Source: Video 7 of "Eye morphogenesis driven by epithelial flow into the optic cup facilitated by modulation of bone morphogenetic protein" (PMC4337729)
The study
The authors film living zebrafish embryos while the two-layered optic vesicle becomes the optic cup. They follow the layer facing the lens and the layer facing away from it (lens-averted), and test what BMP signalling does in this process.

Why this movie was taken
It is the BMP4 condition. The embryo carries rx2::BMP4, which expresses BMP4 throughout the eye, and rx2::GFPcaax, a membrane-bound GFP (green) that outlines cells and is driven by the promoter of rx2, a gene active in retinal stem and progenitor cells. Single green channel, one panel, no untreated control alongside. The view is probably dorsal, as in the related figure. Embryos were anaesthetised and embedded in agarose for confocal or multiphoton imaging. Imaging starts at 19 hours post-fertilisation, one frame every 15 min, 63 frames. No clock or scale bar is visible in the frames checked; the optical level is not stated.

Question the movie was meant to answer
How do the shape of the eye and the arrangement of cells in its two layers change over time when BMP4 is expressed throughout the eye?

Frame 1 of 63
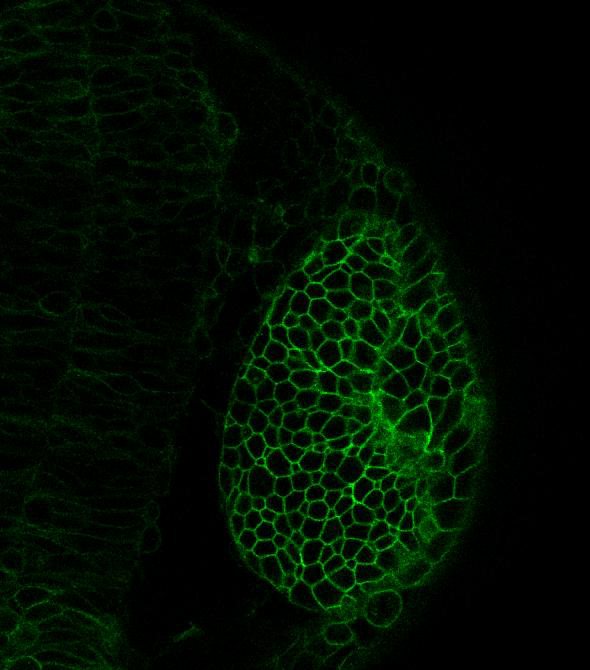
The optic vesicle is an outpocketing of the forebrain: a two-layered neuroepithelium whose layers meet at their apical faces and continue into each other at the rim. In normal zebrafish, the lens-facing layer thickens and bends around the lens as neural retina. Much of the lens-averted layer moves around the rim into the forming cup, while the cells that stay spread as pigment epithelium. Basal attachment and cell shape change help drive this folding, and BMP signalling also patterns the eye. Here rx2 drives BMP4 throughout the eye, testing whether these movements tolerate BMP that probably exceeds local antagonists such as follistatin a (PMC6395882).

At 19 hpf the vesicle is a compact, smooth-edged oval beside the brain, with no cup-shaped hollow or rounded lens in this plane. Its cells express rx2::GFPcaax strongly, whereas the brain's elongated neuroepithelial cells are faint. Most eye cells appear as tightly packed polygons, so the plane probably cuts across their long axes: in the study's control eye, the cells are already elongated in section at this age. A hazy, membrane-rich seam separates this mass from larger, looser profiles on the outer side; it is probably where the basal surface of the future retina faces the prospective lens. The polygons should not be read as a BMP4 effect, since the two eyes are cut differently.

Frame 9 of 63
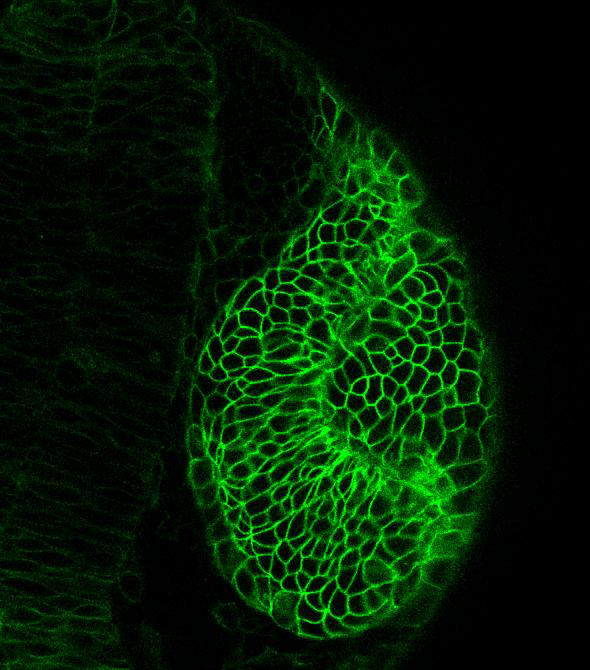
The eye primordium is beginning to fold into a cup around a presumptive lens. Over two hours the inner epithelial cells gradually change from polygonal profiles to longer, more slender ones whose narrowed ends converge on the seam. The seam then bends toward the brain, most clearly in the second hour, and cradles a growing cluster of polygonal cells on the outer side. This fits basal narrowing of neural retina, known to help fold the zebrafish cup. Some of the elongation and of the cluster's growth probably comes from tissue tilting through the optical plane, because a control eye already shows elongated cells in section at 19 hpf.

The seam can be followed as one continuous boundary throughout, so it separates the retina's basal side from the lens. The cluster's strong GFP does not argue against a lens, since the reporter also outlines the lens in the control. A thin row of bulky cells along the brain-facing edge probably belongs to the lens-averted layer. Initial bending thus proceeds despite BMP4; flow around the rim cannot yet be judged.

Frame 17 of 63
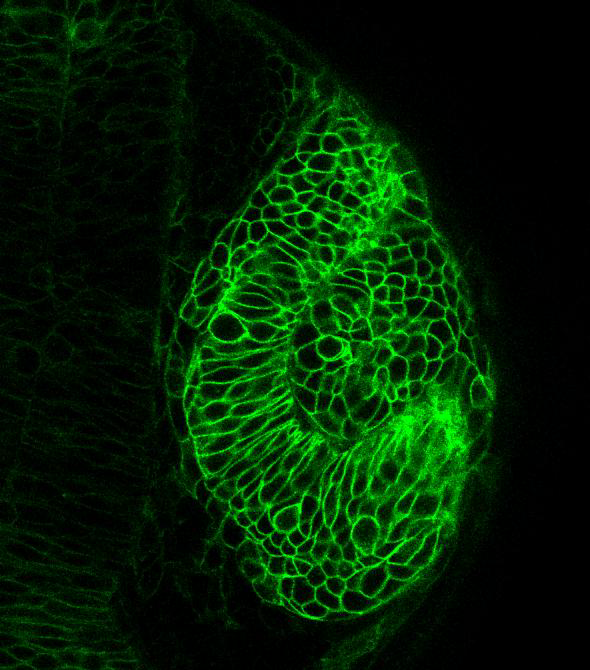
The retina is organising into a radial, pseudostratified epithelium around a lens that is rounding up. Over these two hours, the retinal cells behind the lens align as slender columns, and the boundary deepens from a shallow bend into a smooth arc with a narrow dark cleft, probably containing basement membrane. Both rims flank the lens more closely. The rim beside the wider brain–eye gap is probably posterior (temporal), because the control eye, shown the same way round, stays attached to the brain at the other end.

Large round cells appear near the retina's brain-facing side, as expected when neuroepithelial nuclei move apically to divide. Others round up within the lens, where small rings beside membrane clumps could be divisions or dying cells.

The lens-averted layer is now a thin, faint rim behind the central retina, with bulkier cells remaining nearer the cup's ends. That fits spreading or movement toward the rim, but no individual cell can be followed around it. Under BMP4, retinal folding clearly continues; whether rim flow does remains open.

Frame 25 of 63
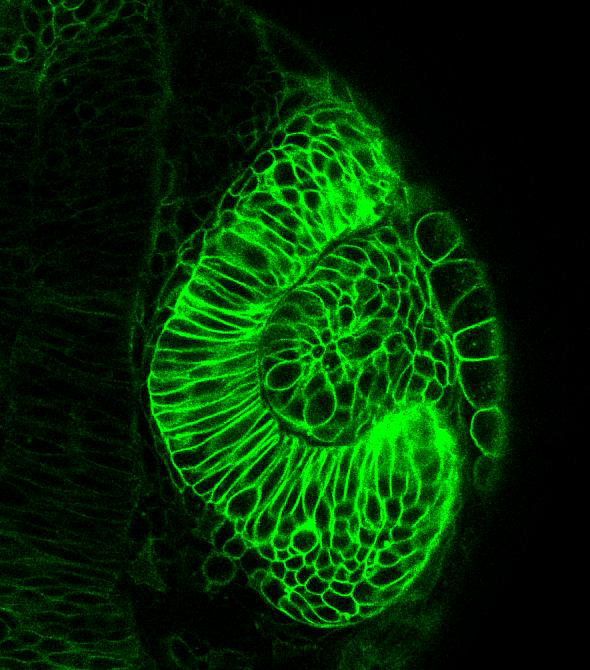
The lens is becoming a separate, centrally organised sphere while the retina extends its columnar epithelium around it. The dark cleft, confined to the deep side of the lens at first, lengthens along both flanks and by the last hour reaches nearly to one rim. Lens cells turn from a loose mosaic into wedges converging on a central rosette, consistent with early primary fibre organisation; zebrafish lenses normally form as a solid mass in this way. A few swollen, rounded profiles there are probably dividing cells.

Retinal columns now occupy much of the arm that was polygonal, through real realignment, tilt into the optical plane, or both. The lens-averted layer is barely visible behind the central retina, yet polygonal cells persist at the opposite end. They could be cells held up outside the rim or obliquely cut retina, so BMP4's effect on flow remains unresolved.

Large, thin-walled cells newly visible outside the lens are probably surface ectoderm or periderm, either entering the plane or gaining reporter signal.

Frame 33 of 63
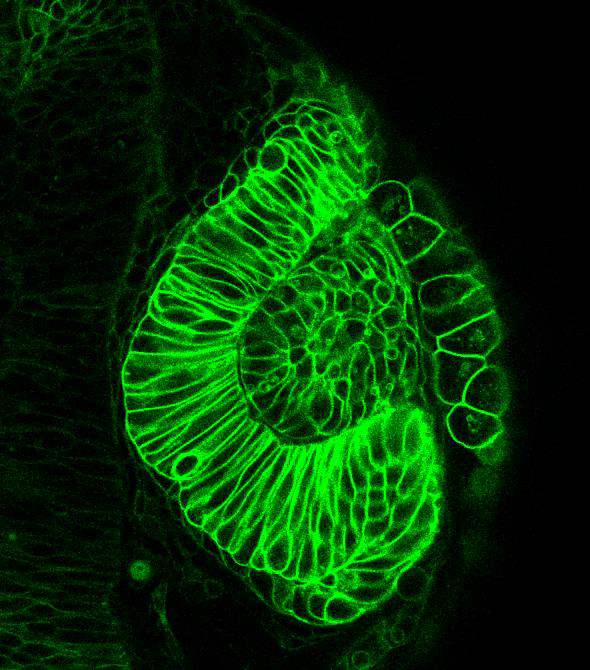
The retina is extending its radial architecture into both arms of the cup, and its posterior rim is revealed as two-layered. Most of the polygonal field there gives way to long columns within the first hour, and the anterior arm follows. A change this fast suggests that at least some of it was retina cut obliquely and then tilted into the plane.

From about 26 hpf, an oblique membrane seam separates these columns from a band of slanted, strongly GFP-positive cells on the outer side, with bulkier cells continuing the band beneath the retina's apical edge. In the control eye the same rim has the same arrangement: the seam is where the apical faces of the two layers meet, and the outer cells are lens-averted epithelium still to enter the cup. The outer band here is therefore probably lens-averted, with transit and delay not yet distinguishable.

Round, probably mitotic cells keep appearing at the retina's apical side, and one rounds up within the outer band. In the lens, the swollen profiles disappear within the first hour, perhaps after division, while deep cells remain wedged around the rosette. A gap opens between the lens and the anterior arm and collects small membrane rings, which also gather in the lens. Dying cells would fit, since apoptosis helps the zebrafish lens detach at 24–26 hpf (PMC1183199).

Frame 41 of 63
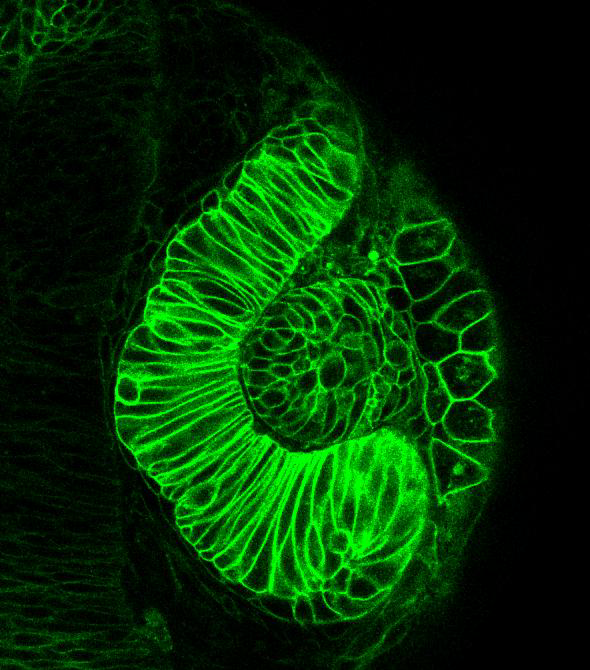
The lens-averted epithelium at the posterior rim is shortening while the retina there completes its columnar packing. The brick-like profiles within the rim persist for about the first hour, then give way to long, curved columns. The oblique seam separating them from the slanted outer cells contracts, until by 29 hpf the columns fan from a small focus on the apical side. That fits late movement of lens-averted cells around the rim, though optical tilt could look similar. Columns and a few bulky GFP-positive cells remain outside the focus. The control passes through the same stage earlier and has almost emptied this rim by 29 hpf, so the comparison favours delay under BMP4, with the caution that it is one eye cut at a different level.

Proliferation continues: an apical cell pinches into a dumbbell, probably in cytokinesis, early in the interval.

The lens rounds off beneath the surface. Its rosette is replaced by nested, curved profiles only in the last half hour, which is too brief to show lasting fibre elongation and may be a change of plane. The gap between lens and anterior arm widens and still holds membrane debris; the arm ends in a smooth, blunt rim and does not wrap closely around the lens here.

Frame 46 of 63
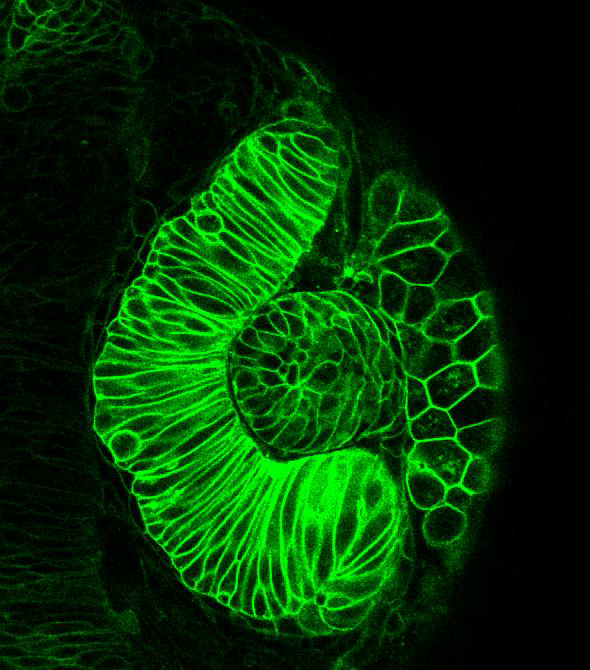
The posterior rim is holding an apical hinge where the retina meets epithelium still outside it. Long rim columns keep converging on the small membrane focus, which has slender columns on its outer side too, while the bulky cells just beyond it shrink from a row to a short, curved cluster that still carries strong rx2::GFPcaax. At 30 hpf the control no longer has an outer columnar layer here. Continued but incomplete passage, as slowed flow under BMP4 would predict, fits best, though drift of the optical plane could also thin the cluster.

The anterior arm's polygonal tip cells become columns within about half an hour, yet the arm stays fairly straight and ends short of the lens. The space between them persists, as it does in the control, and a dark slit opens between this arm and the surface tissue. Round, probably mitotic cells keep appearing at the apical edge of both arms.

The lens gains a smooth outer border, fitting its separation from the surface. Its wedge-shaped cells converge on a central rosette.

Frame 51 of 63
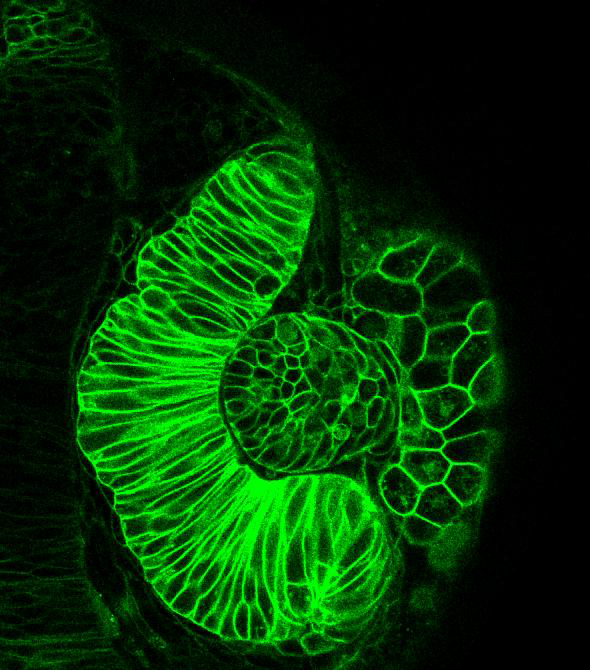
The posterior rim keeps its apical hinge, and a cell apparently divides at it. A column beside the membrane focus swells, rounds up about 45 minutes in, and is replaced by unequal rings, then a bright membrane tangle. Mitosis fits, since neuroepithelial cells round at the apical surface, and would support the focus being apical; the small rings could also be blebs or fragments of a dying cell. The bulky cells outside dwindle to a few flattened profiles, but the slender columns on the outer side of the focus remain. The outer epithelium therefore does not simply empty into the cup: part of it stays columnar outside, well after the control has cleared this rim.

In the anterior arm, a sharp notch cuts into the apical edge over the last half hour, and slanting cells between it and the lens set the arm off from the central retina. A rounded, possibly mitotic cell sits at its base by the end. This could be a crease in the epithelium or an obliquely cut fold; I would not attribute it to BMP4. The arm still does not wrap the lens.

The lens rosette becomes small polygons, probably fibre cells cut crosswise. Small cells, perhaps periocular mesenchyme, appear in the gap beside it.

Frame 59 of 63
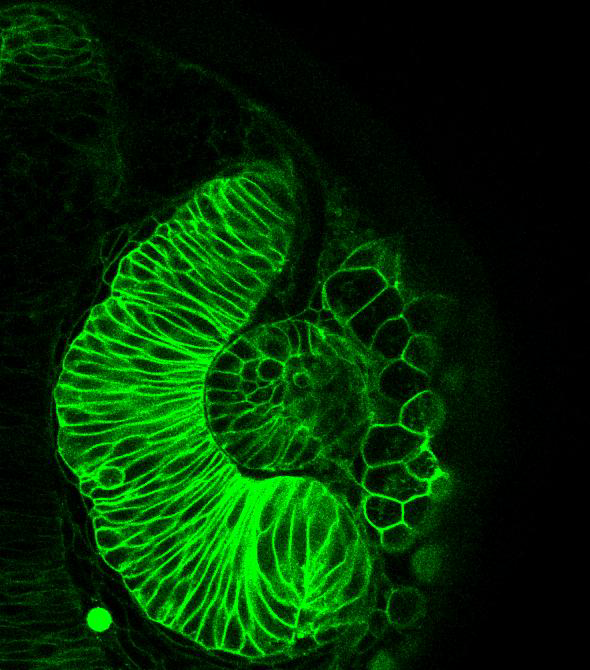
The posterior rim is settling into two columnar limbs that face each other across a short apical seam. The tangled focus narrows to this seam, and curved columns converge on it from the retinal side and from the outer side. The bulky cells beyond it have largely gone, but the outer limb is itself thick, columnar and strongly rx2::GFPcaax-positive. It is probably lens-averted epithelium that has taken on a retina-like form outside the cup. In other zebrafish embryos whose rim migration was blocked, displaced cells likewise adopted neural retina fate (PMC5380436). The surface cell sheet narrows and the outer lens blurs over the same period, so the plane is probably drifting and fine changes here are uncertain.

The anterior arm becomes an unbroken row of columns: its notch softens within 45 minutes, as the rounded cell at its base resolves into a membrane clump, and is largely smoothed after about an hour. That argues against a lasting structural defect. This arm still stands off from the lens.

A dark pocket opens between lens and posterior retina about 45 minutes in and soon narrows again. A rounded, probably mitotic cell near the central retina's apical edge shows that proliferation continues. An intensely fluorescent round body appears between retina and brain and stays put, possibly a dying cell or a phagocyte.

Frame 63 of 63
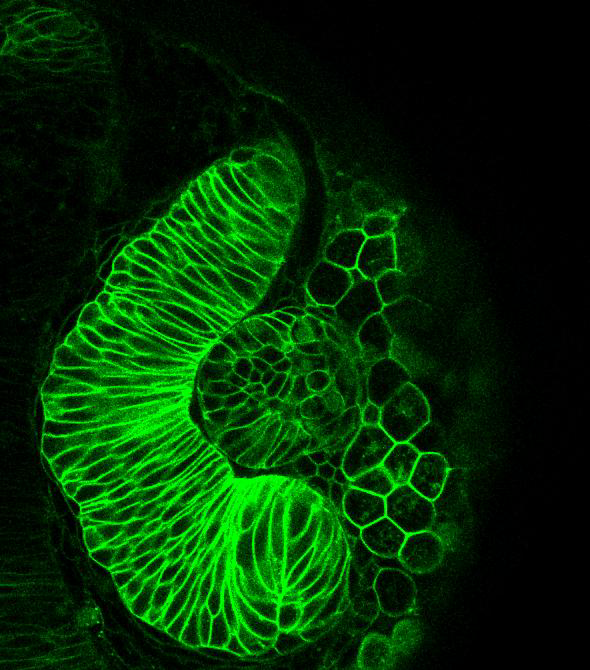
The eye ends the movie with its cup form intact and its posterior rim still two-layered. Columns on both sides meet at a straight seam, and a small rounded cell sits beside it by the end, probably dividing at the shared apical face. The outer limb remains thick, columnar and strongly rx2::GFPcaax-positive at 34.5 hpf, more than five hours after the control cleared this rim. This fits lens-averted epithelium that stayed outside the cup and became retina-like. Other work on rx2::BMP4 embryos reports arrested flow, especially on the temporal side (PMC6395882), which is probably the rim seen here. This movie alone has no cell tracks, so arrest is inferred from the final arrangement and not observed directly.

The rounded cell near the central retina's apical edge is gone within 15 minutes, consistent with completed mitosis. A dark pocket opens between retina and lens at the cup's deepest point in the last half hour. It may be early vitreous space, but an earlier pocket on the posterior side closed quickly, so its permanence is unknown and a shifted plane could also reveal it. The anterior arm still stands off from the lens. The bright round body between retina and brain fades within about 45 minutes, as would fit clearance of a dying cell or its departure from the plane.

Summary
The eye forms when a two-layered neuroepithelium bends around the lens while, normally, much of the lens-averted layer moves around the rim into the cup. At 19 hpf (frame 1), the primordium is compact, and its cells appear as packed polygons, probably because the plane cuts across them. By 21 hpf it bends around a presumptive lens, and by 23 hpf (frame 17) the central retina is columnar, probably helped by basal narrowing. From 23 to 27 hpf, a cleft separates the retina from the lens, lens cells gather around a rosette, and columns spread along both arms. From about 26 hpf (frame 29), an apical seam at the probable posterior (temporal) rim separates retina from a band of GFP-positive epithelium outside it. The seam contracts to a focus by 29 hpf (frame 41), but columns remain on its outer side to 34.5 hpf (frame 63), forming a two-layered rim. Round, probably mitotic cells keep appearing at the apical edge. Dark pockets open between retina and lens, at least one only briefly. Some of these changes may reflect tilt or drift of the optical plane.

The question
Largely, with one important inference. Under BMP4 the eye becomes a cup with radial columns (frames 1, 17, 41), so folding proceeds, although part of the change from polygons to columns is probably tilt: the control's cells are already elongated in section at 19 hpf. The lens-averted layer thins behind the central retina, but at the posterior rim it does not fully enter the cup. The control has the same seam and outer columns there early, and they disappear by about 29 hpf. The BMP4 eye keeps them to 34.5 hpf (frames 41, 51, 63). This supports delayed or arrested flow, with the remaining epithelium becoming retina-like. A side-view movie of another rx2::BMP4 eye also keeps a thick second columnar layer on one side, and later work reports arrest mainly on the temporal side (PMC6395882). Cells were not tracked here, and the two eyes are cut at different levels, so the arrest itself is inferred.

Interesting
1. The two rims differ: the posterior one keeps a second columnar layer, while the anterior one shows none (frames 41–63). Rim migration is normally most prominent ventrally and temporally (PMC5380436), so excess BMP may matter most where flow is largest. The gap between anterior arm and lens is less telling, because the control has one too. Confidence is moderate. Cell tracks at both rims in BMP4 and control siblings, with nasal and temporal markers, would test it.

2. A notch in the anterior arm's apical edge sharpens by frames 50–52 and is largely smooth by frame 55; a rounded cell at its base is replaced by a membrane clump. The epithelium may crease under crowding or around a division and then recover. The notch is clear; its cause is a guess. 3D imaging of myosin and nuclei, followed by local laser cuts, could test for stress.

3. GFPcaax also outlines lens cells and large surface cells, probably periderm, outside the expected retinal domain. The control's lens is labelled too, so this is not caused by BMP4. If rx2::BMP4 is equally broad, these tissues could signal to the retina. The signal is clear, but BMP4 there is unknown. In situ hybridisation for rx2 and bmp4, plus phospho-Smad staining, would show it.

